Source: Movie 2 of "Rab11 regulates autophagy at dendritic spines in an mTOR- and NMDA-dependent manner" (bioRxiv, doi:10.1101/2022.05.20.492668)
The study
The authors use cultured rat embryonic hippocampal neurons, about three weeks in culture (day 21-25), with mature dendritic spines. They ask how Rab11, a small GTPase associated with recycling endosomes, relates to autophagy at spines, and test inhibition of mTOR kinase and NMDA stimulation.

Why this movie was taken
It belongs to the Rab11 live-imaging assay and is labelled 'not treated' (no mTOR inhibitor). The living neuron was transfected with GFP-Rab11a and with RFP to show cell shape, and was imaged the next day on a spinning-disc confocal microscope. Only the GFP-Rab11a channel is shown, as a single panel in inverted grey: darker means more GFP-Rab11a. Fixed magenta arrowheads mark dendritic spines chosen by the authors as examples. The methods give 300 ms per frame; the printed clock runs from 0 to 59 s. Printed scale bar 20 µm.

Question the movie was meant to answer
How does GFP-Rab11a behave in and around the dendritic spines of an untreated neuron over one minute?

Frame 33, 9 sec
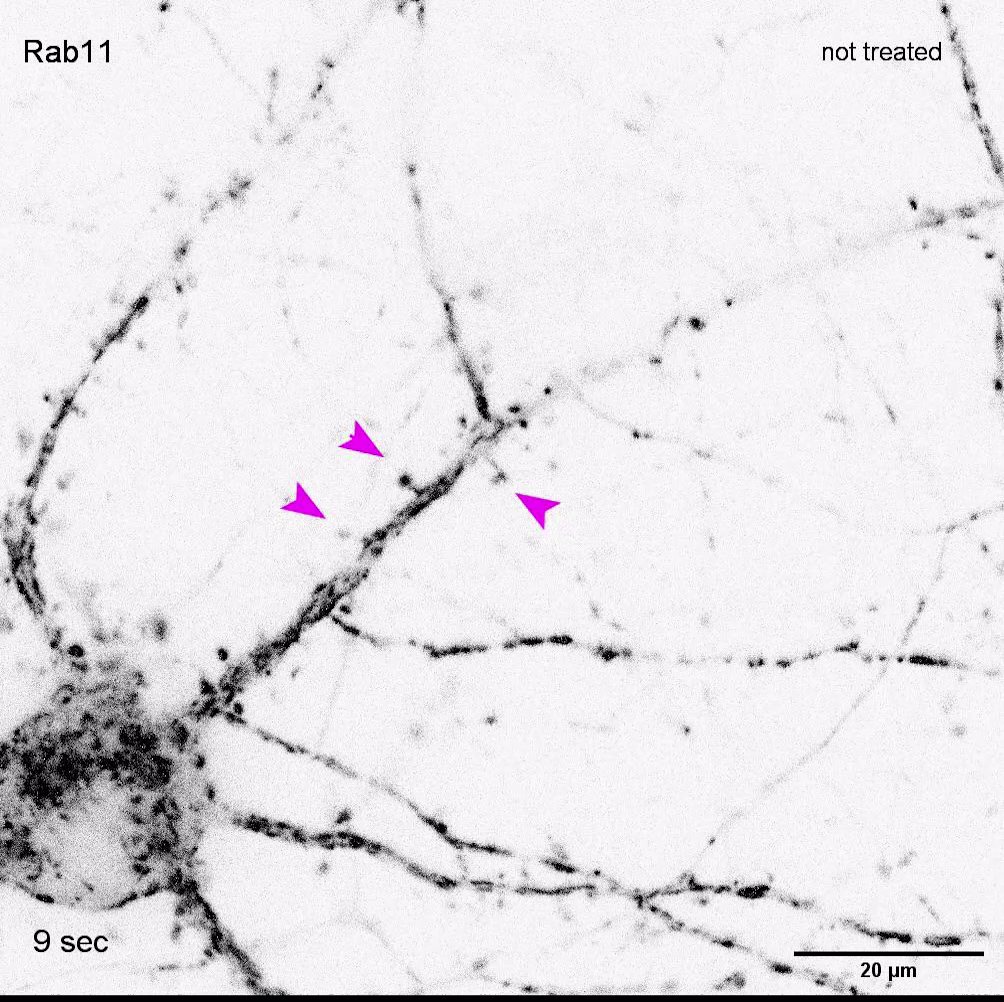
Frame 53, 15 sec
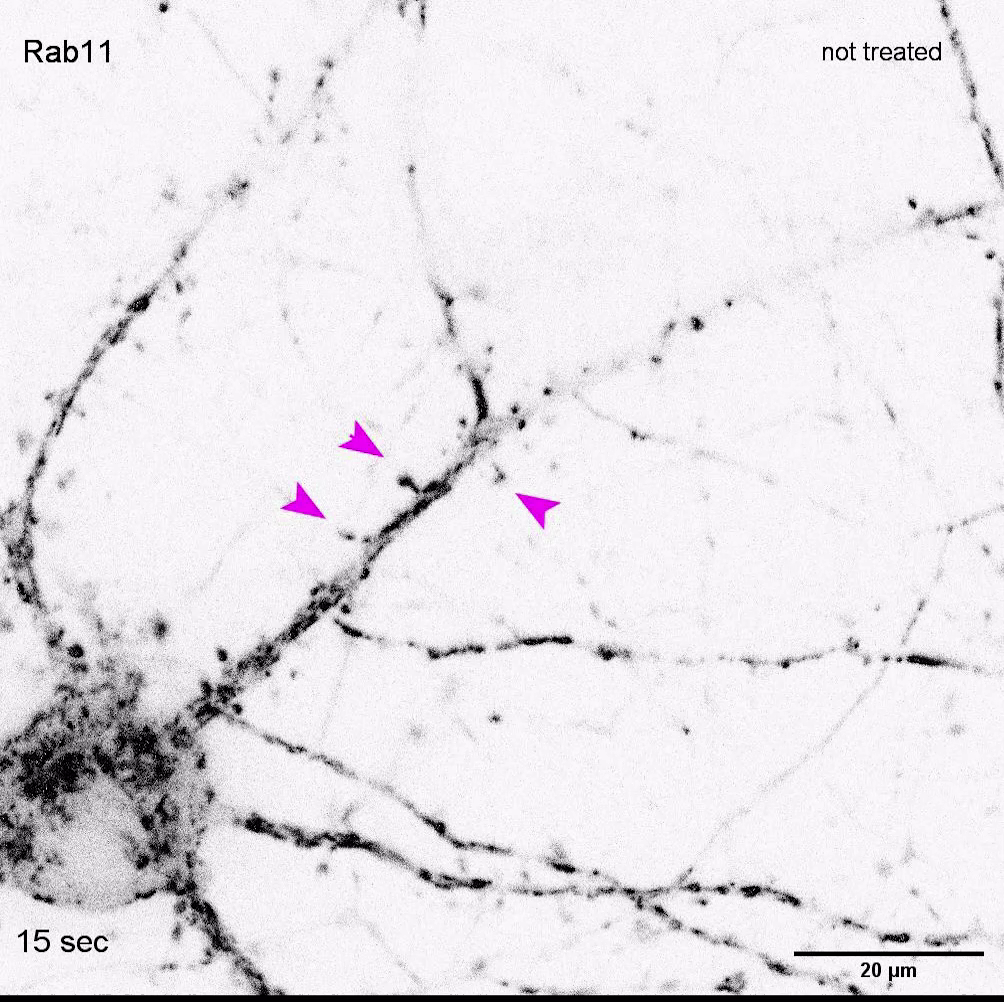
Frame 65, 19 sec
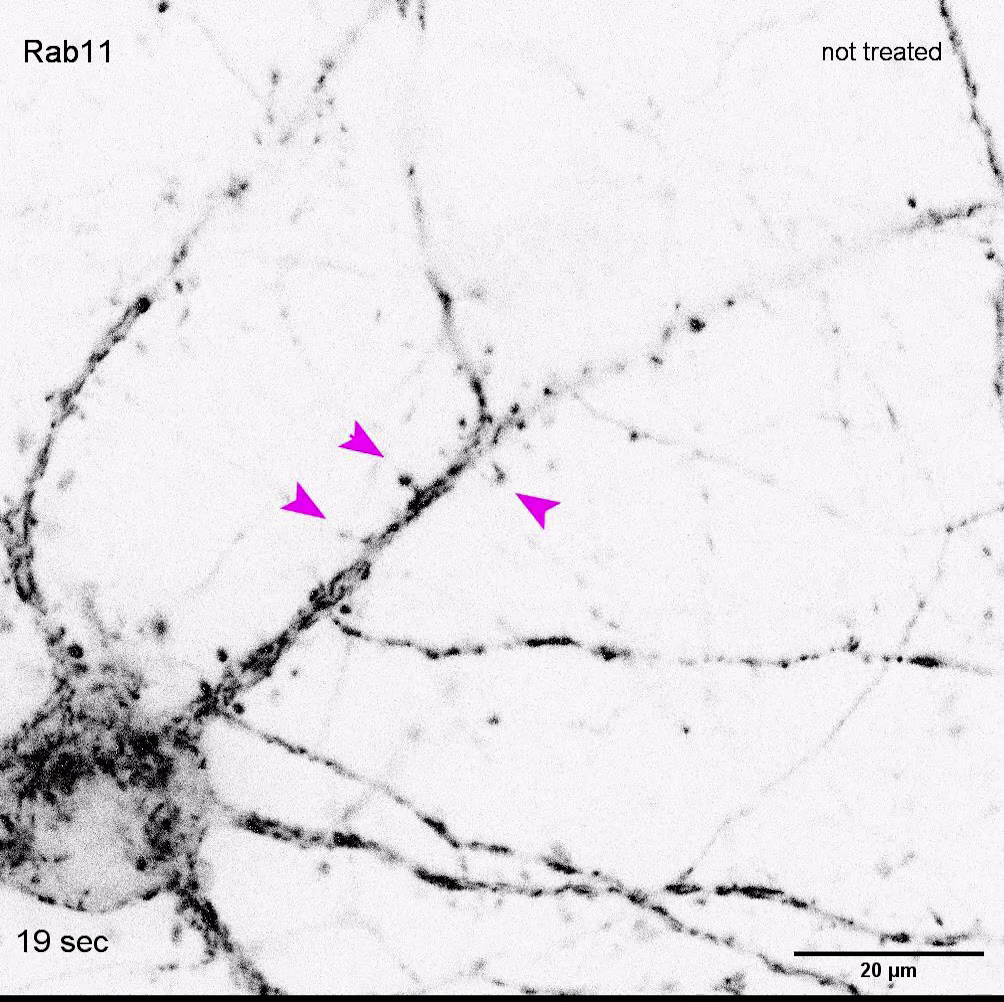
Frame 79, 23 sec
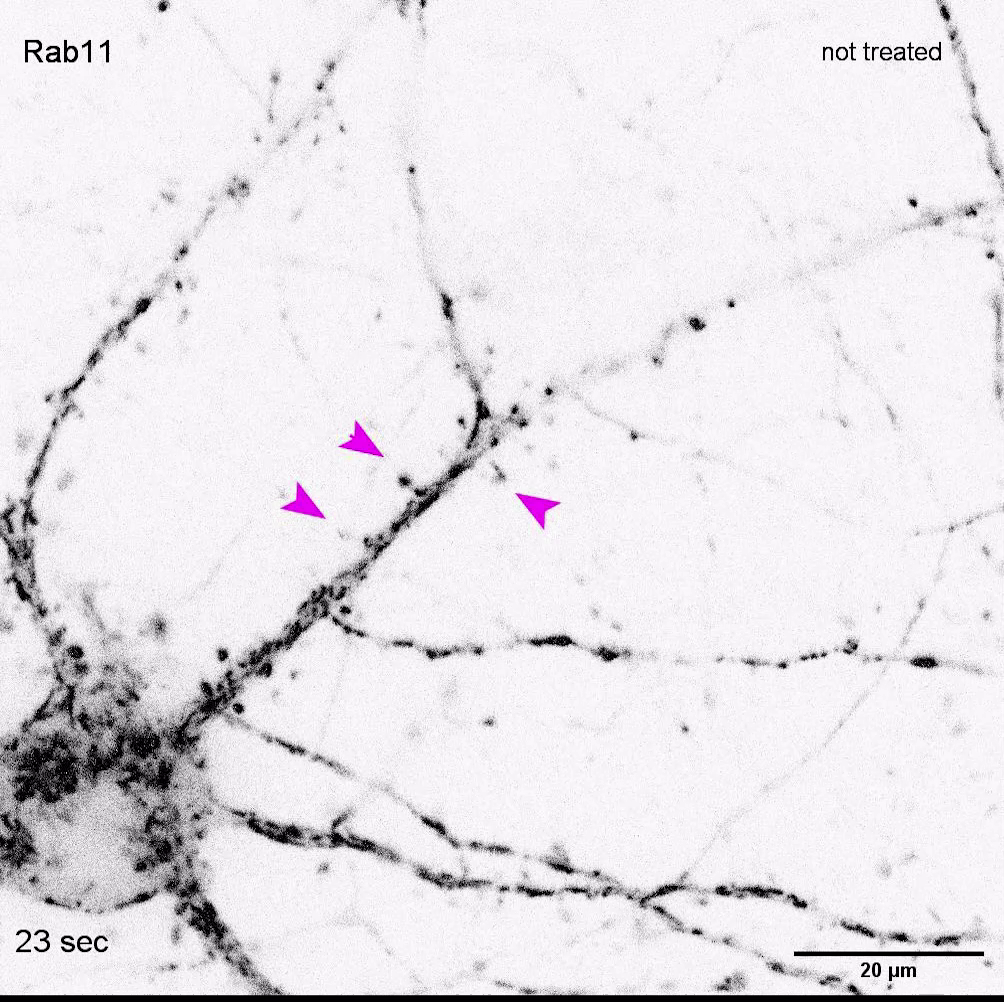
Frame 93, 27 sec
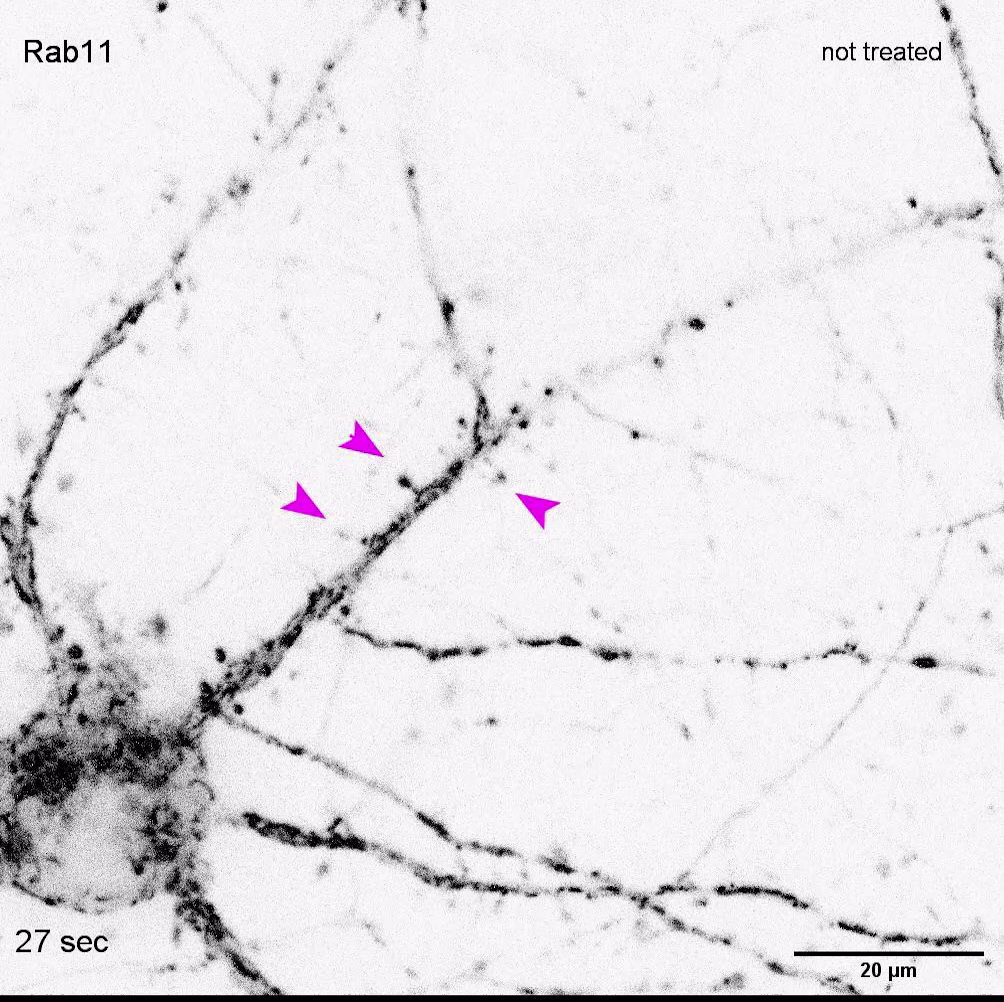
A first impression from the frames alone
One spine empties of Rab11 membrane and refills in under ten seconds. Seen: the dark Rab11 spot in this spine fades at about 13-15 s, the spine stays nearly empty to about 19-20 s, then a dark streak reappears and by 23 s joins the shaft. The earlier notes report that the RFP fill still shows head and neck during the empty period. Known: recycling endosomes can enter and leave spines. Inference: the same spine can lose its recycling store and regain one within seconds, so occupancy in a single snapshot would misclassify it. This bears directly on the question, and the authors did not mark this spine.

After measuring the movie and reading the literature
Rab11 briefly leaves one spine, then returns
In one side protrusion of one untreated neuron, most of the Rab11-labelled recycling membrane disappears from view for about five seconds and then returns while the protrusion stays visible, a clear example of the spine traffic the authors already count and show.

Two tests that would settle this cannot be run on these files: a z-stack through the spine head, and tracking or photobleaching of single carriers. What follows is one event in one cell.

Recycling endosomes carry membrane and receptors in and out of dendritic spines. The first reader saw one unmarked side spine lose its Rab11 spot at about 13 s and regain it by about 20 s. The loss and return are there. The file holds 100 distinct images 0.6 s apart, each shown twice. In a fixed head mask GFP-Rab11a averages 109 until 13.2 s, is 47 at 14.4 s, 25 at 18.0 s and 107 at 20.4 s, then flickers for about ten seconds. The head is depleted by about three quarters for about five seconds, not emptied.

The main doubt was focus. Movie 1 is the same recording with the RFP fill, in step with this one. RFP drops 16% in the gap against 71% for Rab11, the outline stays, and later RFP is lower still while Rab11 is full. A protrusion at x 496, y 719 shows what focus or shape change looks like: both colours fall together, twice.

Some readings go the other way. RFP does dip in the same seconds, and the two colours are weakly and positively correlated. No rise at the neck base marks the departure, while faint signal beyond the tip does rise. The protrusion is crossed or prolonged by a thin process, so 'spine' is an inference. A dot at the base of the left neck at 17.4-18.6 s and a streak into the head at 20.4-21.0 s suggest that the refill came from the shaft. Exit route, motor and identity of the returning membrane are untested.

Of 28 hand-picked protrusions this is the only one whose Rab11/RFP ratio falls below 0.3. Most others hold a steady store, so the warning about snapshots applies to this spine and cannot be extended to spines at large. It did not repeat in the one independent movie, which lacks a fill and is a weak test.

The paper already has the behaviour. It scores vesicles entering or leaving spines within a minute, with about 66% of Rab11-positive spines mobile. Fig. 1C, recorded just before drug, shows a spot at 0 s, none at 15-45 s and a spot again at 60 s within a persistent RFP outline. Related papers report Rab11 endosomes in spines. What is added is one timing from one protrusion in one plane, so I score it low.

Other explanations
1. Whole-head focus loss or lateral drift, about 0.04: RFP and outline are nearly steady, though a 16% RFP dip means a small focus part is possible.
2. The carrier moves in depth inside a head that stays visible, about 0.1: not excluded without a z-stack; the neck dot and streak make it less likely.
3. The carrier belongs to a thin process crossing or prolonging the protrusion, about 0.08: both channels show a faint line from the tip past the upper dendrite, and faint distal GFP goes from about 7-9 to 12-25 units in the gap, against a head loss of about 75 units. 'Spine' is itself an inference: RFP shows a head with two neck-like limbs.
4. Bleaching, display scaling, repeated or spliced frames, about 0: full recovery, flat background, regular duplicates.

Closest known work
NEAREST: the source preprint 10.1101/2022.05.20.492668 (opened): same cells, label and behaviour, with loss and return in Fig. 1C. Left as new: one timing in seconds, from one protrusion.
PMC11864627 (opened), authors' summary: Rab11a endosomes enter spines and are immobilised by INK128; no single-spine kinetics.
PMC7793921 (opened at passages), a review citing Esteves da Silva 2015: removal of Rab11 endosomes from spines lowers AMPA receptors and PSD-95; a manipulation. The 2015 paper, the most likely place for basal spine entry and exit data, was not found by search and not read.
PMC6193507 (opened at passages), a review citing Wang 2008: myosin Vb moves recycling endosomes into spines in LTP; stimulated.
PMC5624785 (opened at passages): GFP-Rab11 vesicles at 4 Hz in dendrites and spine-resident recycling endosomes; no vacancy times in those passages.
PMC7546627 (opened at passages): brief ER visits to spines at 10-min sampling; different organelle.
PMC2808209 (search abstract only, not opened): GRASP-1 and recycling endosomes.

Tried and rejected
Automatic site picking: 16 of 35 GFP-positive sites reached an 'empty' state and 5 cycled, but many followed RFP closely (11 of the 16 have correlation 0.67 or more) and several picks lay on neurites; not used as a rate.
Line kymograph: its path missed the left limb, so a fixed RFP head mask replaced it. Its neck-base trace, which shows no rise at the loss, is kept as contrary evidence.
Movie 3 cycle search: 4 of 217 sites had deep loss and return with Atg9A retained, but the galleries show sites on or beside shafts with moving neighbours; rejected. As this search found no clear true case, its null is weak.
GFP-only axon of another cell as the main reading: mean RFP shows the same structure; the crossing process stays a rival.
Checks failed and yielded no measurement.

